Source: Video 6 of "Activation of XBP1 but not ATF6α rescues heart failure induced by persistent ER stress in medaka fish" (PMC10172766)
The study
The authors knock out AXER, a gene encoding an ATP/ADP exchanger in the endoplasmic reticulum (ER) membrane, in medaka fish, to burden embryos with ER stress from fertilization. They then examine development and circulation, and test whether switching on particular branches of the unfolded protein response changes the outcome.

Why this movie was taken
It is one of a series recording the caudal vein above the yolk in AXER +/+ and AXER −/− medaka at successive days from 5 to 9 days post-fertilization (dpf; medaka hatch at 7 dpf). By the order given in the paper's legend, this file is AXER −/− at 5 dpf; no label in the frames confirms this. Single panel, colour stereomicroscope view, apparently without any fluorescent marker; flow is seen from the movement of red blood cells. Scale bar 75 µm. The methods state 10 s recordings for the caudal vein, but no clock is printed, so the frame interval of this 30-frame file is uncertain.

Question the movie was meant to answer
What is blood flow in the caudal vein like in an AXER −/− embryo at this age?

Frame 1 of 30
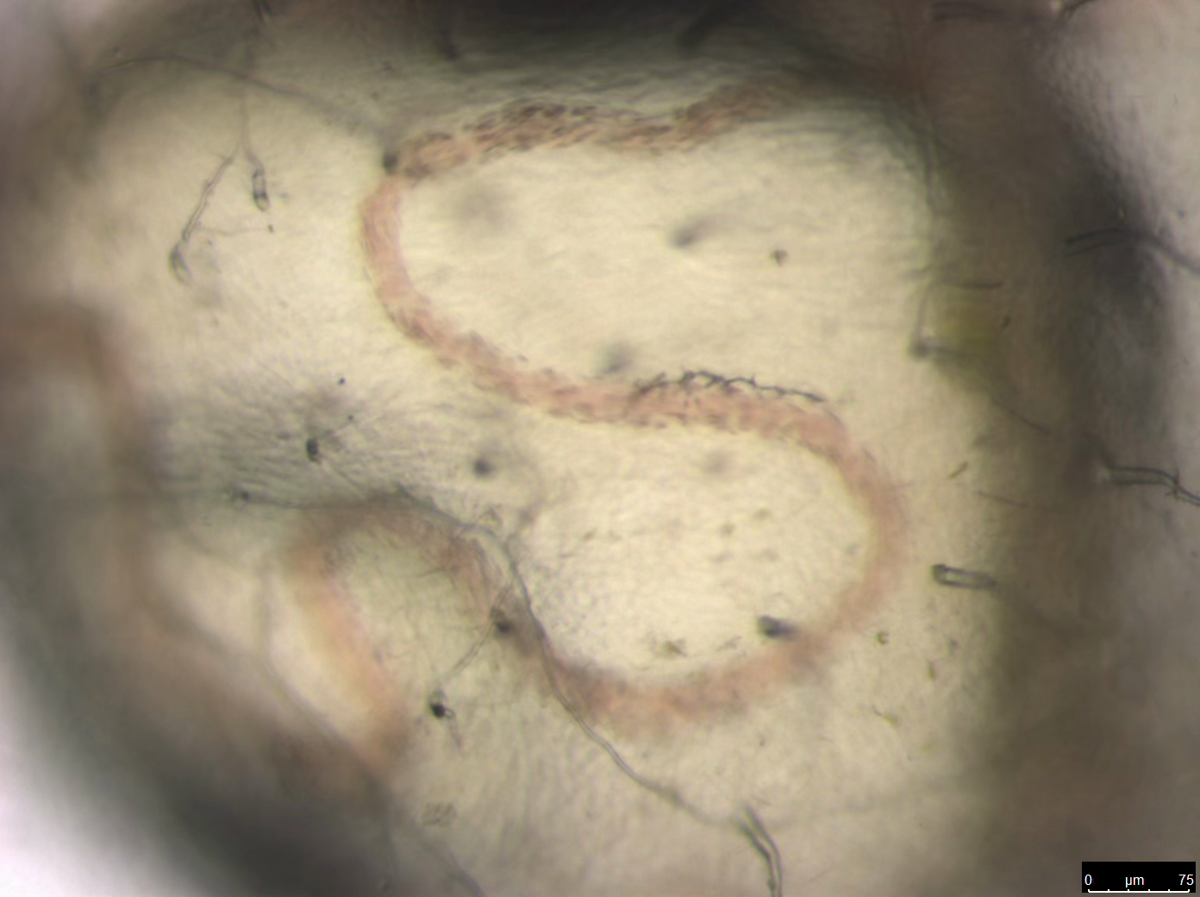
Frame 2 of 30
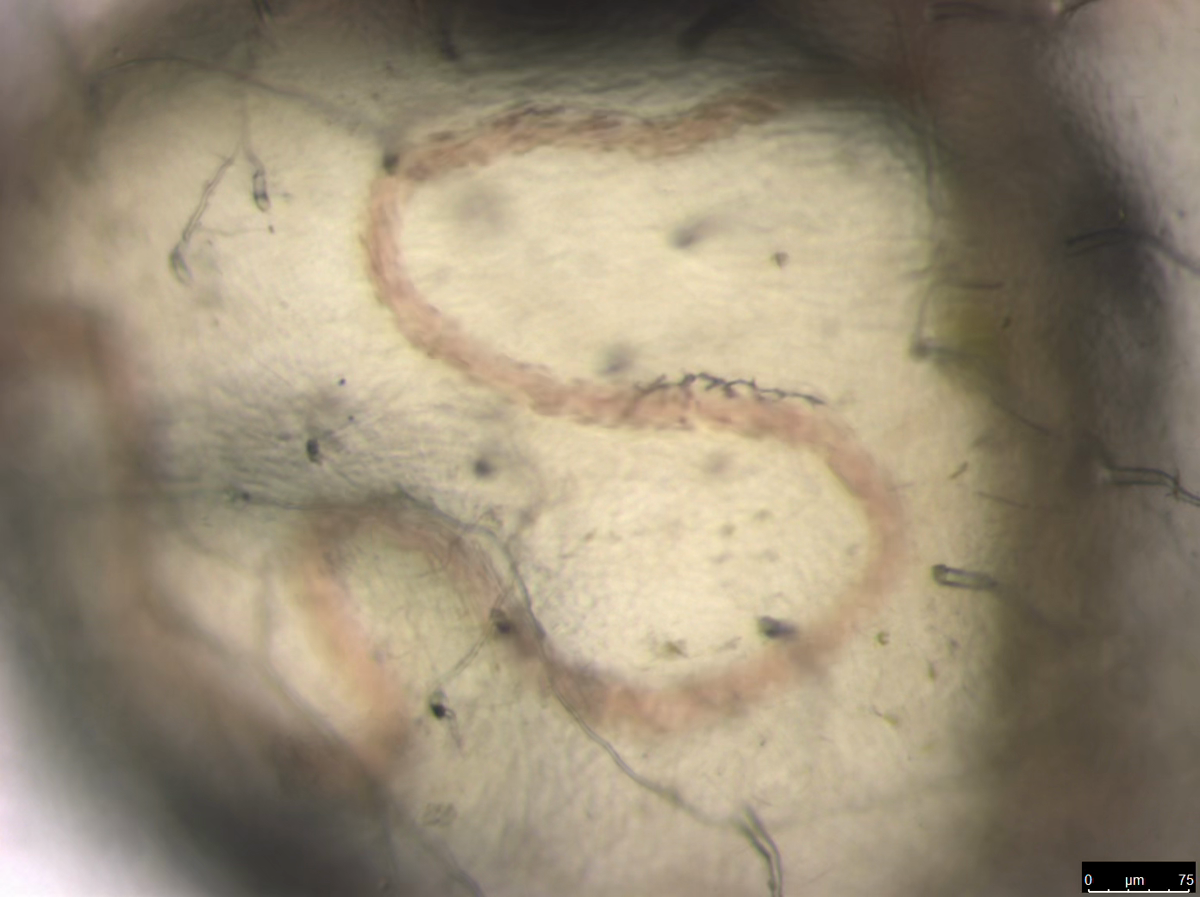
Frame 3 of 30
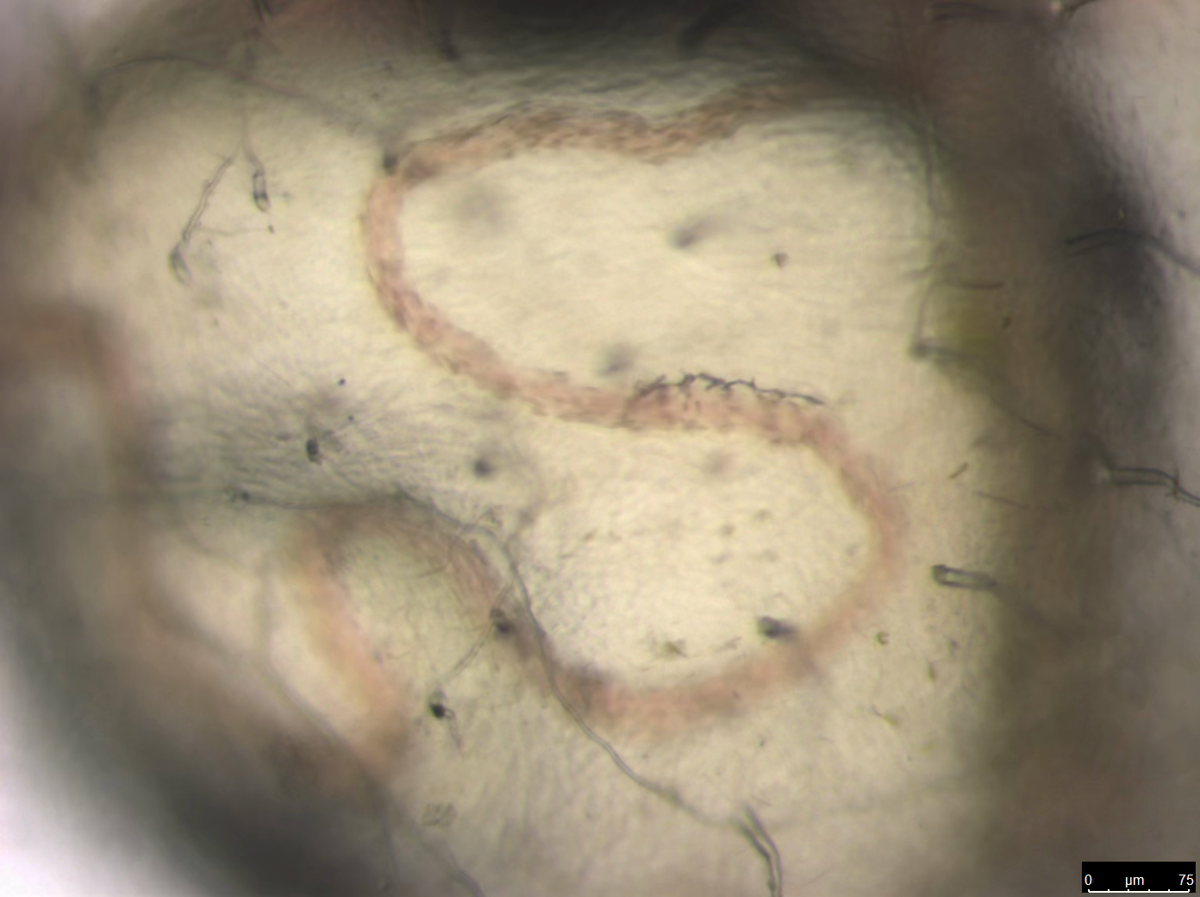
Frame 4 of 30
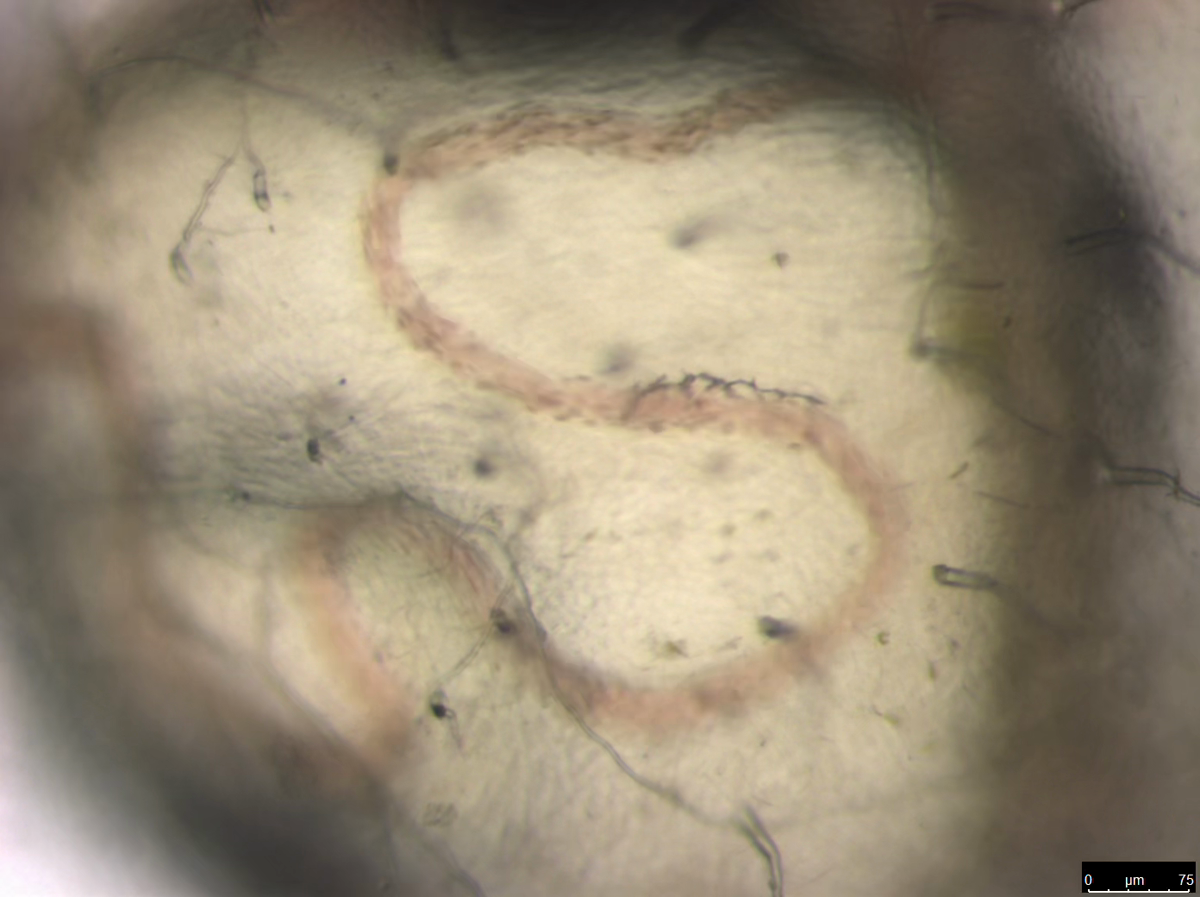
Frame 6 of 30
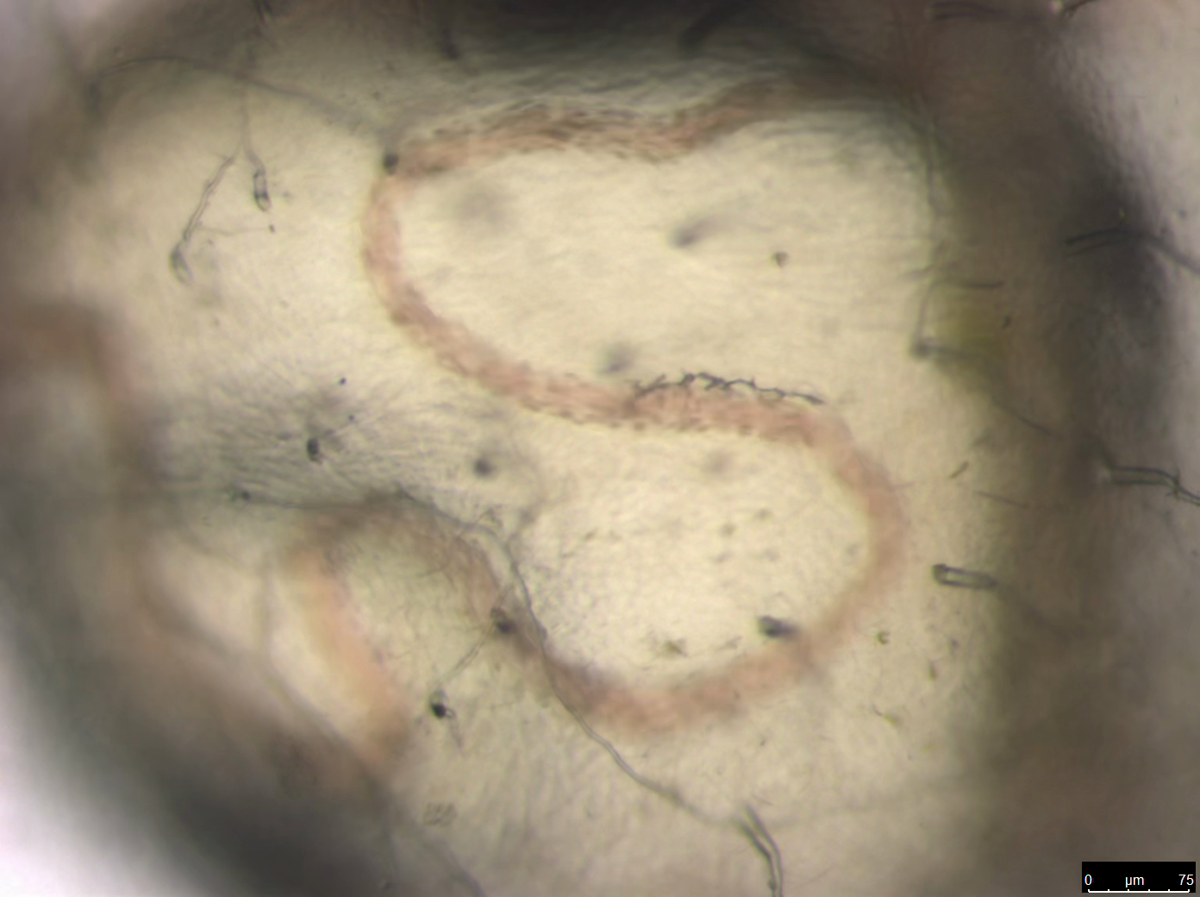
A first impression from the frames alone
At 5 dpf the presumed AXER −/− vein is still fully perfused, so the later failure of flow probably develops after vessel and blood formation. Frames: the vein is filled and red cells advance one way in every step, with no plug or lasting stall. Earlier notes measured about 37 µm per frame on average. Sister recordings, as quoted in the summary and identified by file order, show about 3 µm per frame at 7 dpf and no movement at 8 and 9 dpf. Inference: losing AXER does not block vessel building, red-cell production or pumping up to this age, so the failure looks progressive. Maternal AXER product, slow loss of folding capacity or slow loss of heart output could each delay it. The somewhat lower pace than the +/+ sister (about 40 against 59 µm per frame in the core) could be an early sign, or only embryo, vessel-calibre, temperature or frame-interval variation.

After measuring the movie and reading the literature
Mutant fish blood flows before heart fails
In the one five-day-old medaka embryo filmed without the AXER transporter, blood still runs steadily through the yolk vein, and films of mutants two to four days older show flow nearly or fully stopped, as the source paper already reports.

What cannot be tested comes first: the filmed fish cannot be genotyped here, no clock is printed, and each genotype and day has one film. Within those limits, the observation stands.

In this film, labelled AXER -/- at 5 dpf in Fig S2, the yolk vein is full of moving red cells. They advance 40 µm per frame in one direction in 29 of 29 steps, faster in the centre than near the walls, and 9 of 9 overlapping segments agree. The deeper loop moves at 38 µm per frame in 25 of 29 steps; the other four fail to match in defocused tissue. Doubling the lag doubles the displacement, and there are no repeated frames or important drift. The same measurement gives 33 at 6 dpf, 3 at 7 dpf and about zero at 8 dpf in the mutant films; a film matching the 9 dpf panel is also still. No wild-type film older than 6 dpf was opened.

The reading, that flow fails after the circulation is built, is also right and is the source paper's own. It dates slowing to 7 dpf and abnormal hearts to 6 dpf, and shows normal looping and no significant difference in ventricle, atrium or heart rate at 5 dpf. The films do not show why failure is delayed. Raised BiP mRNA at 2 dpf argues against complete masking by maternal AXER, and accumulating damage fits, but neither was tested.

Only the numbers at 5 and 6 dpf are additional. In 2 of 2 same-age pairs the mutant is slower, 40 against 59 and 33 against 46 µm per frame, with a weaker pulse, 10 against 15% and about 1 against 13%. A pulse of wild-type strength would have been detected in the 6 dpf mutant, unless aliased. NPPC is also raised in mutant hearts at 5 dpf. Against an early defect, the two wild-type films differ from each other by 14 µm per frame, the 6 dpf wild type is close to the 5 dpf mutant in speed and overlaps it in pulse, vein positions differ, and heart size is unchanged at 5 dpf. I put an early mutant effect at about one in five.

The closest paper outside the source, on zebrafish scfd1 mutants with ER stress, describes cardiac defects already prominent by 3 dpf and death by 8 dpf.

Overall: a correct observation and a correct reading, already in the source paper, with a weak lead on earlier slowing.

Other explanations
1. Wrong file or genotype: about 3%. Against: Fig S2 still matches. Cannot be checked by genotyping.

2. Maternal AXER fully masks the defect to 5 dpf: about 10% as main cause. Against: BiP mRNA raised at 2 dpf. Partial masking not tested.

3. Flow already impaired at 5 dpf by the mutation: about 25%. For: slower in 29 of 29 steps than the slowest V1 step, although only just at the extremes (47.8 v 47.9); weaker pulse; narrower column; NPPC about four-fold up in hearts at 5 dpf (Fig S4E). Against: steps are not independent fish, 1 film against 1; the +/+ 6 dpf film (46) is nearer to this mutant (40) than to the +/+ 5 dpf film (59); V6's pulse interval overlaps that of V2; V6 column width is close to V1's lower quartile; heart size and rate not significantly different.

4. Ordinary variation between embryos, vein position, temperature or calibre explains the 5 dpf gap: about 60%. For: the two +/+ films differ by 14 µm/frame. No within-group replicate to test it.

5. Different frame interval explains the gap: about 10%. Against: near-equal pulse period in frames and similar published heart rates at 5 dpf. Not excluded, because the pulse may be aliased.

6. Matching artefact: under 2%. Null, lag, lane, segment and stopped-flow controls all pass.

Rivals 3-5 concern only the 5 dpf gap.

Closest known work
Nearest: PMC10172766, the source (opened). Same finding and the same films. Left as new: only frame-based vein speed, pulse and width at 5-6 dpf, from one film each.

Nearest outside it: PMC10607167 (opened at passages). Zebrafish scfd1 mutants: ER stress, progressive slow heart rate, smaller and weaker ventricle by 5 dpf, death by 8 dpf. Same: a secretory-pathway defect giving progressive embryonic heart failure. Differs: gene, species, cardiac defects already prominent at 3 dpf, no yolk-vein flow series in the passages read.

Abstracts only: PMC6113206 (AXER in cells); PMC12702678 (medaka ER chaperones and notochord); PMC7696531 (zebrafish heg1 cardiomyopathy).

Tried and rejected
- Stall or plug: none in the traced core; four unmatched steps in the defocused deep loop remain unexplained in detail.
- Duplicates, drift, neighbour-cell jumps: rejected.
- Missed pulse in V7 through poor sensitivity: a pulse as strong as V2's would have been found in 100% of injected trials, one of 5% only in 49%. Aliasing to a blind frequency is not excluded.
- Absolute speeds and advance per heartbeat: withdrawn, because the pulse may be aliased.
- Heart-rate calibration at 6 dpf: not used; Fig 5B gives about 90 v 98 per min and Fig S4C about 105 v 130.
- Steady speed: Video 6 rises from 37.6 to about 41 µm/frame over the film; no decline.
- V3 to V5 not opened (limit reached), so no +/+ flow control at 7-9 dpf; the late loss is compared with younger +/+ films and with the paper's statement.

